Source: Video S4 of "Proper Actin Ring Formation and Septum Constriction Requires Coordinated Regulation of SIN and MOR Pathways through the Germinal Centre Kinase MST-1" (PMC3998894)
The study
The authors study MST-1, a germinal centre kinase of the filamentous fungus Neurospora crassa, and ask how it relates to two kinase networks, SIN (septation initiation) and MOR (morphogenesis). They use deletion mutants, live imaging and biochemistry. Hyphae are divided by septa, cross walls built with a cortical actomyosin ring and left with a pore.

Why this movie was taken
It is part of the comparison of septum formation in wild type and in the mst-1 deletion strain; this movie shows the deletion strain (Δmst-1). Green is BNI-1-GFP, the only formin in this fungus, used to follow the ring. Red is FM4-64, which stains the plasma membrane. Single view of a hypha, both channels merged. Images were captured every 20 s; the printed clock (min:s, one time per channel, green about 1.5 s after red) runs from 0 to about 45 min 20 s. Many file frames are repeats. No scale bar is visible.

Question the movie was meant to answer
Where and when does BNI-1 appear in a hypha lacking MST-1, and how do the BNI-1 signal and the membrane change over time?

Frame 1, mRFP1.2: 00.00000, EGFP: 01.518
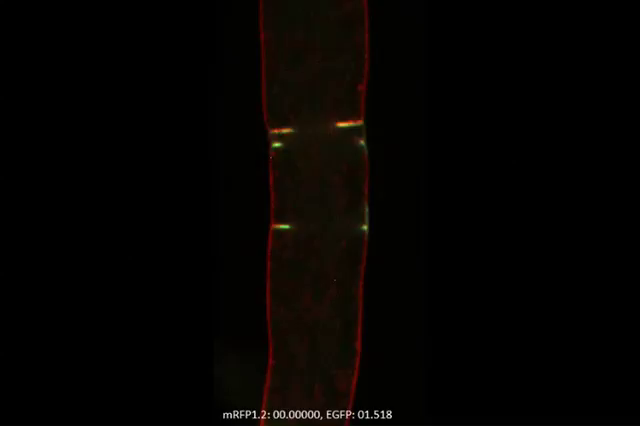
A Neurospora hypha is a tube of shared cytoplasm that partitions itself with septa. In wild type, a cortical tangle of helical actomyosin cables assembles first, up to 35 µm long. The formin BNI-1 joins it as a band about 10 µm wide and condenses with it into a ring, which constricts while plasma membrane and wall grow in behind it, leaving a pore (PMC4011870). The SIN kinase cascade is needed for septation (PMC3804505). Here MST-1 is missing, so the movie probes whether this kinase controls where rings form, how many form, and how they close.

This hypha is already septating at three sites within about one hyphal diameter, whereas wild type starts a new site about 250 µm beyond the last septum (PMC4011870). The uppermost septum is most advanced: FM4-64-stained membrane projects from both sides, coated with BNI-1, around a wide central gap. Just below it, a second site has only short BNI-1 patches at the cortex. At the lowest site, the membrane has grown in on one side with BNI-1 concentrated toward its inner edge, while the opposite side has just a cortical spot and a faint BNI-1 streak along the wall. That lopsidedness could mean an incomplete or uneven ring, or a tilted one cut obliquely by the optical section. Whether these sites compete, merge or all finish is still open.

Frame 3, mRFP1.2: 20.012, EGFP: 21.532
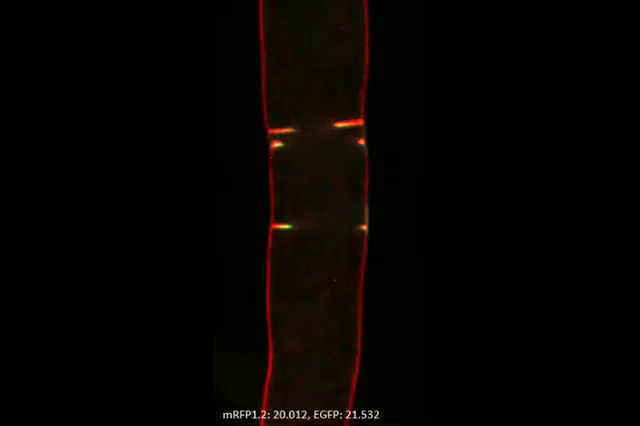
All three rings are constricting at once, and membrane is following them inward. In 20 s, the inner tips of the upper septum and of the lowest septum's longer arm each move slightly toward the hyphal axis, so no site has visibly stalled in favour of another. At the lowest site BNI-1 stays at the advancing tip, with FM4-64-stained membrane behind it. That fits a formin held at the actomyosin ring while vesicle fusion, probably, supplies membrane for the fold.

The second site now shows FM4-64 alongside BNI-1 on both sides, so ingression has begun there. FM4-64 also brightens along the lateral walls, so part of this gain could be dye loading or exposure rather than new membrane.

The lowest site's short side now carries a small fold too, which weakens the idea of a ring missing there; uneven or tilted closure remains possible. The BNI-1 streak along that wall persists, not yet gathered into the ring.

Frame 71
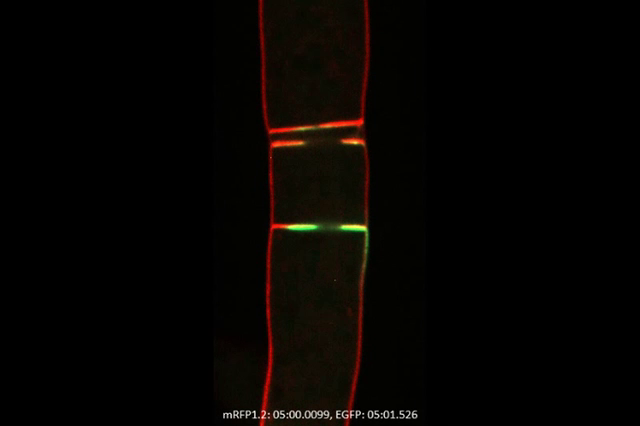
All three rings keep constricting, so the crowded sites neither merge nor cancel one another. In under 5 min the openings of the upper and second septa narrow by about 40% of the hyphal width and that of the lowest by about 60%, so the lowest ring is the fastest. The upper septum spans the hypha by about 4:20, leaving at most a pore too small to resolve and weak BNI-1 near the centre. The second is still open by about two-fifths of the width.

What separates the sites is formin loading. BNI-1 at the lowest ring climbs from about 1:20 and reaches roughly three times its starting amount, forming broad inner bands with mostly FM4-64 behind the longer arm. The second ring gains only about half as much again, yet keeps closing. The lowest ring may draw more from a shared BNI-1 pool, and its extra formin could help it close faster, though nothing here tests that.

Its shorter arm also advances, favouring a ring that reaches both sides and closes off-centre. The cortical BNI-1 above that arm fades, while a streak appears below it; whether BNI-1 moved or was recruited anew is unresolved.

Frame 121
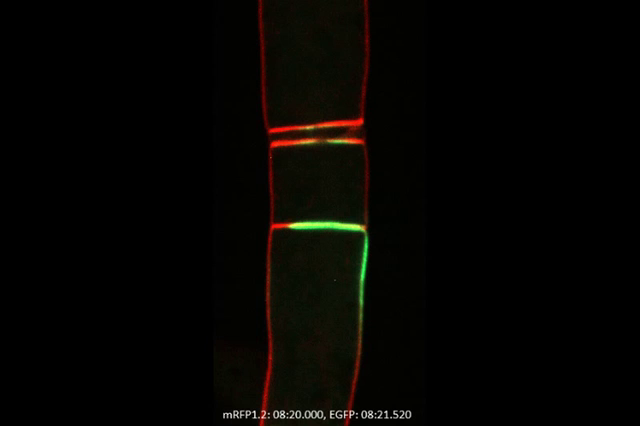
The lowest ring closes while keeping its formin. Its BNI-1 bands meet at about 6:00 and membrane fills in by about 6:40, leaving at most a pore too small to resolve; the completed plate then bows slightly. As the longer arm grew, the outer end of its BNI-1 band stayed put while the inner end advanced, so BNI-1 is left along much of the new septal membrane. In wild type the formin rides the advancing edge and is excluded from the rest of the plate (PMC4011870), so this retention may be part of the mutant defect.

BNI-1 also spreads along the side wall below the short arm. The streak's leading end advances by about a fifth of a hyphal width per minute, and its bright part reaches about 0.9 of a width at 8:20, after the ring has closed. It may be a poorly confined zone of this septum, or formin joining a cortical cable array on its way to a new site; in wild type, actin cables leave a young septum for the next site (PMC4011870).

The second ring, with far less BNI-1, narrows to a small central gap with BNI-1 at its inner edges, so heavy formin loading is not needed for closure. Faint FM4-64 between the upper two septa near one wall could be a membrane link or out-of-focus septum.

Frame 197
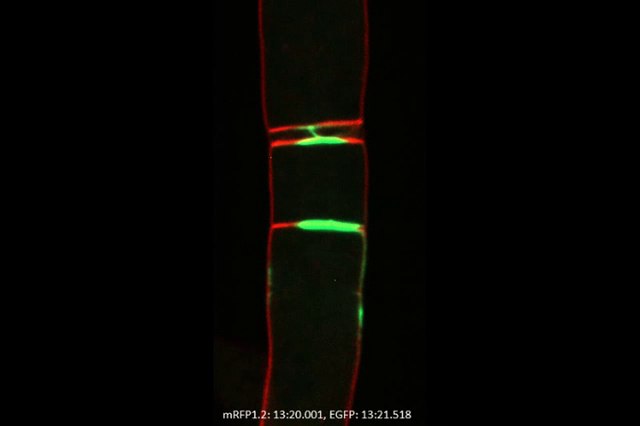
The hypha closes its second ring and starts a fourth septum. The second ring's arms meet at about 9:00, and its BNI-1 then doubles by 12:00, so most of its formin arrives after closure. The upper septum, closed long before, also regains BNI-1 near its centre. From about 9:20 a BNI-1 strand leaves that patch and reaches the second septum by about 10:40. The two septa may be turns of one spiral ring; this strain's actin is known to form open spirals in the same study's z-stacks, but a separate cable would look similar here. At the lowest septum BNI-1 thickens into a lens while its outer edge draws inward.

Below, the wall BNI-1 array behaves as a ring precursor. Its bright part lengthens to more than a hyphal width by 10:00 and a weaker stretch appears on the opposite wall from about 9:00. From about 11:00 both condense toward one level. Wild-type cable tangles also shorten into rings, taking about 7 min (PMC4011870). At 13:20 small FM4-64 notches mark both walls at a level strongly covered by BNI-1 since about 8:00. The brightest remaining patches lie just below the notch on one wall and just above it on the other, as a tilted or helical array would when cut lengthwise.

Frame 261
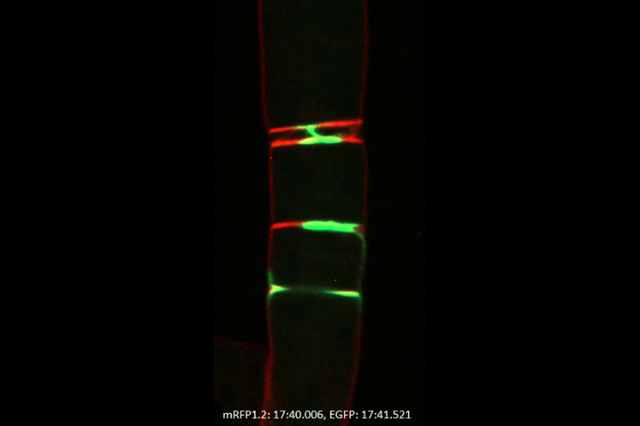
The hypha commits to a fourth septum, about two-thirds of a hyphal width below the third. The ring forms at the membrane notches: from about 13:40 BNI-1 and FM4-64 rise together in the folds, so formin loads as the membrane ingresses. The cortex at this level carried strong BNI-1 minutes earlier, so formin also came before the fold, as in wild type, where a BNI-1 band precedes ingrowth by about 3 min (PMC4011870). The bright wall focus just below fades in place. Its formin may exchange through the cytoplasm to the ring or simply leave; it does not visibly slide.

One arm leads and the other thickens later from a forked base, its upper prong running up the wall where the opposite BNI-1 patch lay. That fork suggests a ring still joined to part of its tilted precursor. By 17:40 the arms have together crossed just over half the hypha. A faint BNI-1 line spans the gap from about 15:20, probably the ring's out-of-focus arc.

At the second and third septa, the BNI-1 zones shrink slowly inward, suggesting confinement toward the pore region. The strand between the upper two septa thickens and brightens, so it is still recruiting formin.

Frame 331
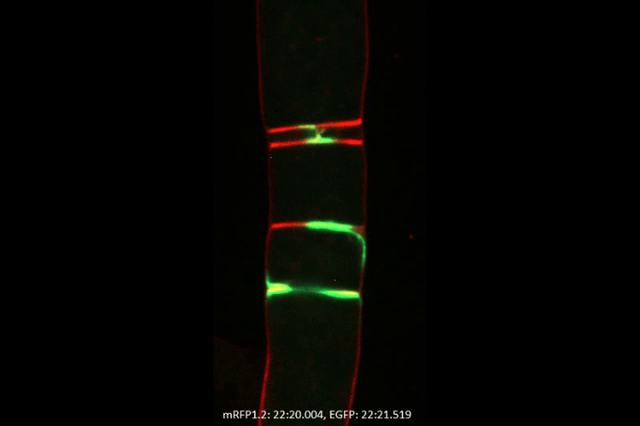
The fourth ring closes across the plane first filmed, yet remains open at another depth. Its arms advance and are joined by a thin, bright BNI-1 line by 19:20, about 6 min after the notches, close to the 5.5 min of wild type (PMC4011870). A gap of about a third of the width then returns by 20:40, closes by 22:00 and returns at 22:20. The optical plane shifts each time: lower wall FM4-64 brightens around the first return, while at 22:20 wall FM4-64 nearer the upper septa dims and their BNI-1 drops in one step. The septum is therefore probably not reopening; different depths close at different times, so the pore lies off-centre.

The older septa do lose some formin. Before the last shift, BNI-1 at the second had already retreated from just under half to just over a third of its width, fitting disassembly toward the pore. The sharper drop at 22:20 is largely optical. In that new plane the link between the upper two septa is a distinct FM4-64 strand sloping opposite to the BNI-1 strand, so membrane joins them, perhaps as a twisted sheet.

From about 20:00 a BNI-1 band strengthens from the third septum's shorter side onto the wall below, perhaps a second cortical cable array. No FM4-64 notch marks a fifth site yet.

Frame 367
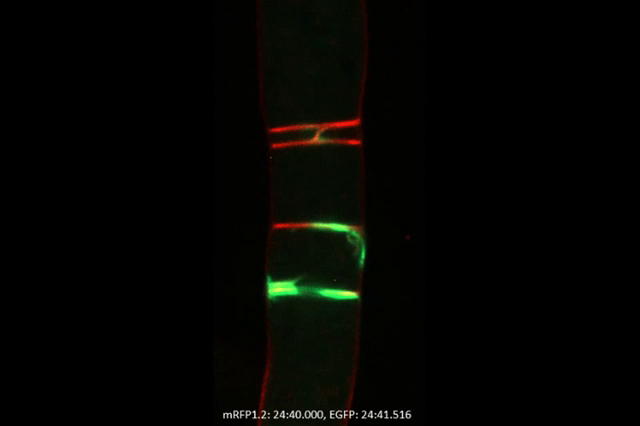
The fourth ring closes across a second depth and is then seen open at a third. After the shift at 22:20 its gap narrows steadily, from nearly a third of the hyphal width at 22:40, until a BNI-1 line joins the arms at about 23:40 and brightens by 24:20. At 24:40 the gap is back in one step, while the hypha looks about 3% narrower, wall FM4-64 dims by about a third and the second septum's BNI-1 loses almost half its signal. The plane has moved away from the hypha's widest level, so the last opening probably lies toward one face. That is acentric closure in depth, as the same study's z-stacks show for this strain; wild-type BNI-1 rings there close concentrically.

The membrane strand between the upper two septa persists in both planes, so it extends in depth and is not a chance overlap. It contains membrane, perhaps where two folds joined or where one spiral septum passes between its turns.

Below the third septum's shorter side, a BNI-1 loop first seen faintly at 22:20 brightens gradually, then looks much larger after the second shift. It lies inside the wall band, so formin-bearing cables probably leave the cortex here. The third septum's own BNI-1 holds steady between the two shifts, so its apparent loss at 24:40 is mostly optical.

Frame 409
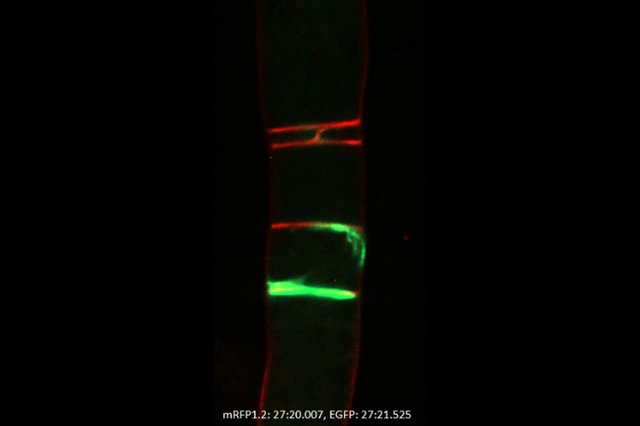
The fourth ring finishes closing in the last plane that showed an opening. With focus now steady, the dim strip between its arms becomes a narrow neck by 25:00 and a bright, continuous line by 25:40–26:00. That is about 12 min after loading began and 6 to 7 min after the first filmed plane closed, so this off-centre ring takes about twice the wild-type 5.5 min (PMC4011870) to shut every depth sampled. The neck then thickens until BNI-1 spans nearly the whole septum, whereas wild-type formin ends on its inner third and then disappears (PMC4011870). The arms join at slightly different levels, supporting a tilted or misaligned ring. A fine BNI-1 spur leaves the thicker arm for the cytoplasm, perhaps an attached actin cable.

The third septum loses BNI-1 within this same plane, so the loss is real, although bleaching may add to it. FM4-64 alone now marks more of its longer side, and the remaining formin lies toward the shorter side, as expected if the pore is off-centre. Below it, the BNI-1 loop becomes several irregular strands while the array as a whole gains slightly. That suggests a loosely bundled cable array that is not condensing into a ring, and there is still no FM4-64 notch for a fifth septum.

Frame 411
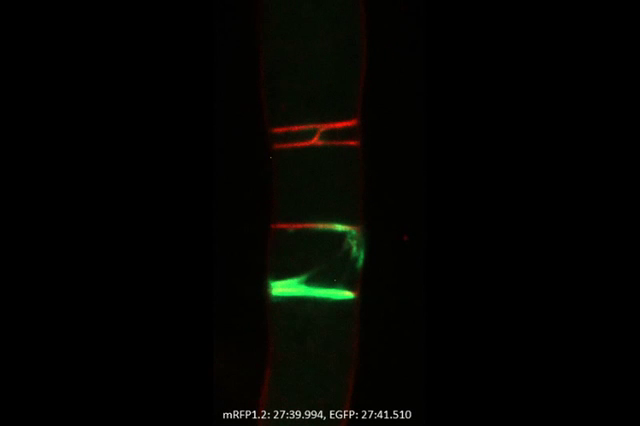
The system probably changes little in these 20 s; the optical plane moves. The hypha looks about 7% narrower, FM4-64 on both side walls dims by about a quarter to two-fifths, and BNI-1 on the third septum falls by about a quarter, all together. No remodelling would change every structure at once, so this is a section nearer one face of the hypha.

That section is informative about shape in depth. The fourth septum's thicker arm is forked here: one branch crosses as the closed septum, while the spur is longer and brighter, with a faint tail angled toward the BNI-1 strands below the third septum's shorter side. The spur therefore probably continues out of the previous plane. It and the strands may be parts of one oblique, perhaps spiral, actomyosin array running from the fourth septum to the opposite wall, but cables splaying separately from each structure would look similar.

No FM4-64 is resolved along the spur, so a membrane fold like the link between the upper septa is not shown. The looser strands and shorter wall band are expected from the same change of section, so they do not show that the array is coming apart.

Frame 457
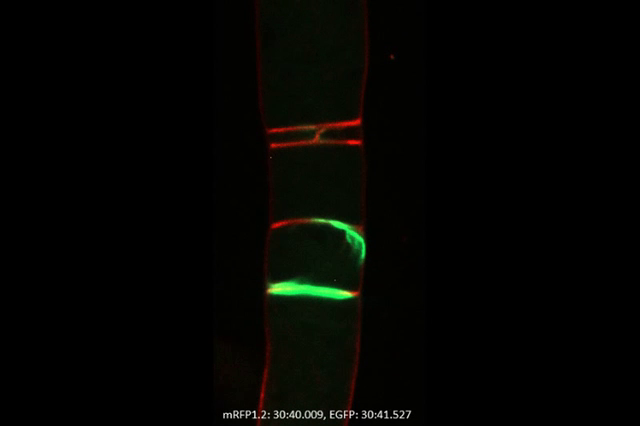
The third septum bows abruptly away from the fourth. It is flat at 30:20, and 20 s later its middle has risen by about 5% of the hyphal width while its edges stay anchored. The compartment below probably briefly had the higher pressure, so the septum is still flexible and its pore small or plugged enough to resist flow. Contraction of the BNI-1 band below would more likely pull it the other way.

From 28:00 to 28:20, that band becomes bright and continuous from the septum to the side wall, while the fourth septum's spur shrinks to a faint stub. FM4-64 on the walls recovers and the hypha widens in the same step, so the plane has returned and these structures did not suddenly remodel. In the steady plane that follows, the band gains about 15% more BNI-1 by 30:00 and then levels off, so some recruitment there is real. Whether it joins the fourth septum through the spur is unresolved.

At the third septum's corner, FM4-64 still reaches the wall above the band, so BNI-1 follows a separate path there, perhaps an actin cable or tilted fold. FM4-64 also emerges beyond BNI-1 at the fourth septum's outer end, possibly early clearance toward the pore.

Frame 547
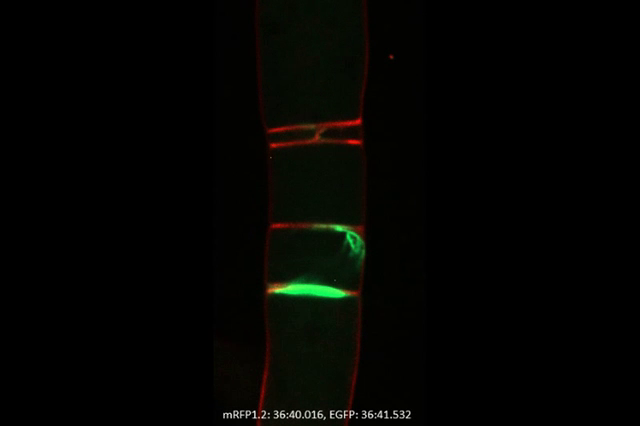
The fourth septum enters the formin-withdrawal phase that the older septa went through. Its BNI-1 retreats steadily from both outer ends, from over nine-tenths of the septum to about four-fifths, leaving a lens over the centre and FM4-64-stained membrane at both sides. Actin is probably being dismantled outside-in toward the pore, but the centre is too bright to tell whether BNI-1 moves there or is simply lost at the edges. The forked base of the thicker arm now shows as split FM4-64, so the fork involves membrane, perhaps two joined folds, as a misaligned ring could leave.

The third septum is flat again by 31:20, within 40 s, and stays flat, as expected of a flexible plate once a brief pressure difference has evened out. Its BNI-1 keeps declining. The band below holds until about 32:00–33:00, then frays and dims, especially along the side wall. No membrane is uncovered beneath that loop, which favours actin cables over a fold, and no fifth septum starts. The upper two septa and their link are essentially unchanged, so that connection is stable.

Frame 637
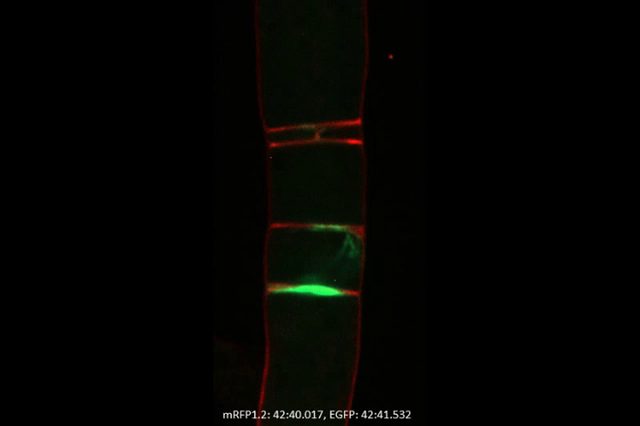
The hypha is now mainly dismantling its formin arrays. At the fourth septum, BNI-1 keeps withdrawing from both ends, from about four-fifths to three-fifths of the septum, and FM4-64-stained membrane is left behind in place. The remaining lens gets slightly thinner rather than thicker, and total BNI-1 signal falls by about a quarter, so edge BNI-1 is probably released to the cytoplasm, not piled up at the pore, although the saturated centre could hide some transfer. Bleaching could dim the signal but would not by itself explain this outside-in order.

Around the third septum, BNI-1 leaves the side wall and corner first, mostly by about 40:00. A weaker stretch persists on the septum, with a few strands hanging into the cytoplasm. The wall and corner still carry FM4-64 but the strands show none, further favouring residual actin cables over a membrane fold. The array thus dissolves without making a fifth septum. Wild-type hyphae also occasionally abort a cable tangle that starts to coalesce and then disperses (PMC4011870), so this failure alone is not specific to the mutant. The upper septa keep their membrane link.

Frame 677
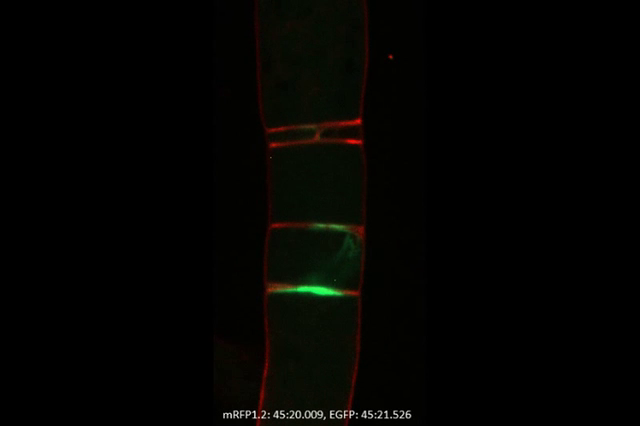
The fourth septum continues to lose formin from its edges. The BNI-1 lens shrinks from about three-fifths to half of the septum, and it thins as well, while FM4-64-stained membrane stays in place, including the split membrane at the thicker arm's base. Shrinkage in both dimensions again favours net BNI-1 release over packing at the pore. A substantial lens still remains about 20 min after the last filmed plane closed, so disassembly is much slower than constriction; in wild type, formin disappears once septation is complete (PMC4011870).

A faint BNI-1 trail runs from the tuft below the third septum's corner toward a haze above the lens, without resolved FM4-64. Sparse actin cables may link the two septa, although out-of-focus signal could contribute.

The third septum and the linked upper pair barely change, and no fifth septum starts. Without MST-1, this hypha can still build and close rings, four of them within about two hyphal widths, whereas wild type spaces new sites by about 250 µm (PMC4011870). That fits poor restraint of septation sites. The off-centre closure and stray arrays also fit a fault in gathering cortical cables into a single flat ring.

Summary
A Neurospora hypha divides its shared cytoplasm by condensing cortical actomyosin cables, joined by the formin BNI-1, into rings, with plasma membrane growing in behind. This Δmst-1 hypha starts with three septa under way within about one hyphal diameter. In the filmed plane the upper closes by about 4:20, the third at 6:00–6:40 and the second at about 9:00. BNI-1 loads heavily on the third septum from about 1:20, then spreads along the wall below, covering more than a hyphal width by 10:00, with a weaker stretch on the opposite wall. This array condenses, and a fourth ring forms at membrane notches within it at 13:20. That ring closes across the first filmed plane by 19:20, but shifts in focus show it still open at other depths until about 26:00. BNI-1 keeps accumulating after closure, then retreats from the septal edges while FM4-64-stained membrane stays. A second BNI-1 array beside the third septum grows from about 20:00 and disperses by about 40:00 without making a fifth septum. At 45:20 a formin lens persists on the fourth septum.

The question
BNI-1 appears at four closely spaced septa and in wall arrays beyond them (0:00, 8:20, 24:40). At the fourth site, the only one whose start is filmed, cortical BNI-1 covers the site from about 8:00, condenses, and then loads into the fold together with membrane from about 13:40. It lines the ingrowing membrane, peaks soon after closure (about 27:20) and withdraws outside-in, leaving membrane behind (45:20). In wild type, sites lie about 250 µm apart, closure takes 5.5 min, and formin stays at the inner edge and then disappears (PMC4011870). Against that, this hypha shows crowding, off-centre and prolonged closure, and excess, slowly removed formin. It is one hypha, and the first three sites began before recording. Several abrupt changes (around 20:40, and at 22:20, 24:40 and 27:40) come from focus, which limits claims about ring shape.

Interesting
First, a membrane strand joins the upper two septa, distinct from 22:20 and still present at 45:20, while an earlier BNI-1 strand sloped the other way at another depth. They could be turns of one spiral septum, as this strain's open actin spirals suggest, or folds that fused. I am confident it contains membrane, but not of its structure; z-stacks and electron microscopy would help.

Second, the third septum bows suddenly at 30:40, then is flat within 40 s. A transient pressure difference is likely, implying a flexible plate and a narrow or plugged pore; actin tension is less likely. Tracking cytoplasmic flow and a Woronin-body marker, or mild osmotic shocks, would test this.

Third, formin load is poorly matched to closure: the second ring closes with little BNI-1 and doubles it afterwards, while the fourth keeps a lens about 20 min after closing. The excess may reflect delayed disassembly around an off-centre pore. Confidence is moderate; z-stacks with Lifeact and myosin, and photobleaching recovery, would test it.

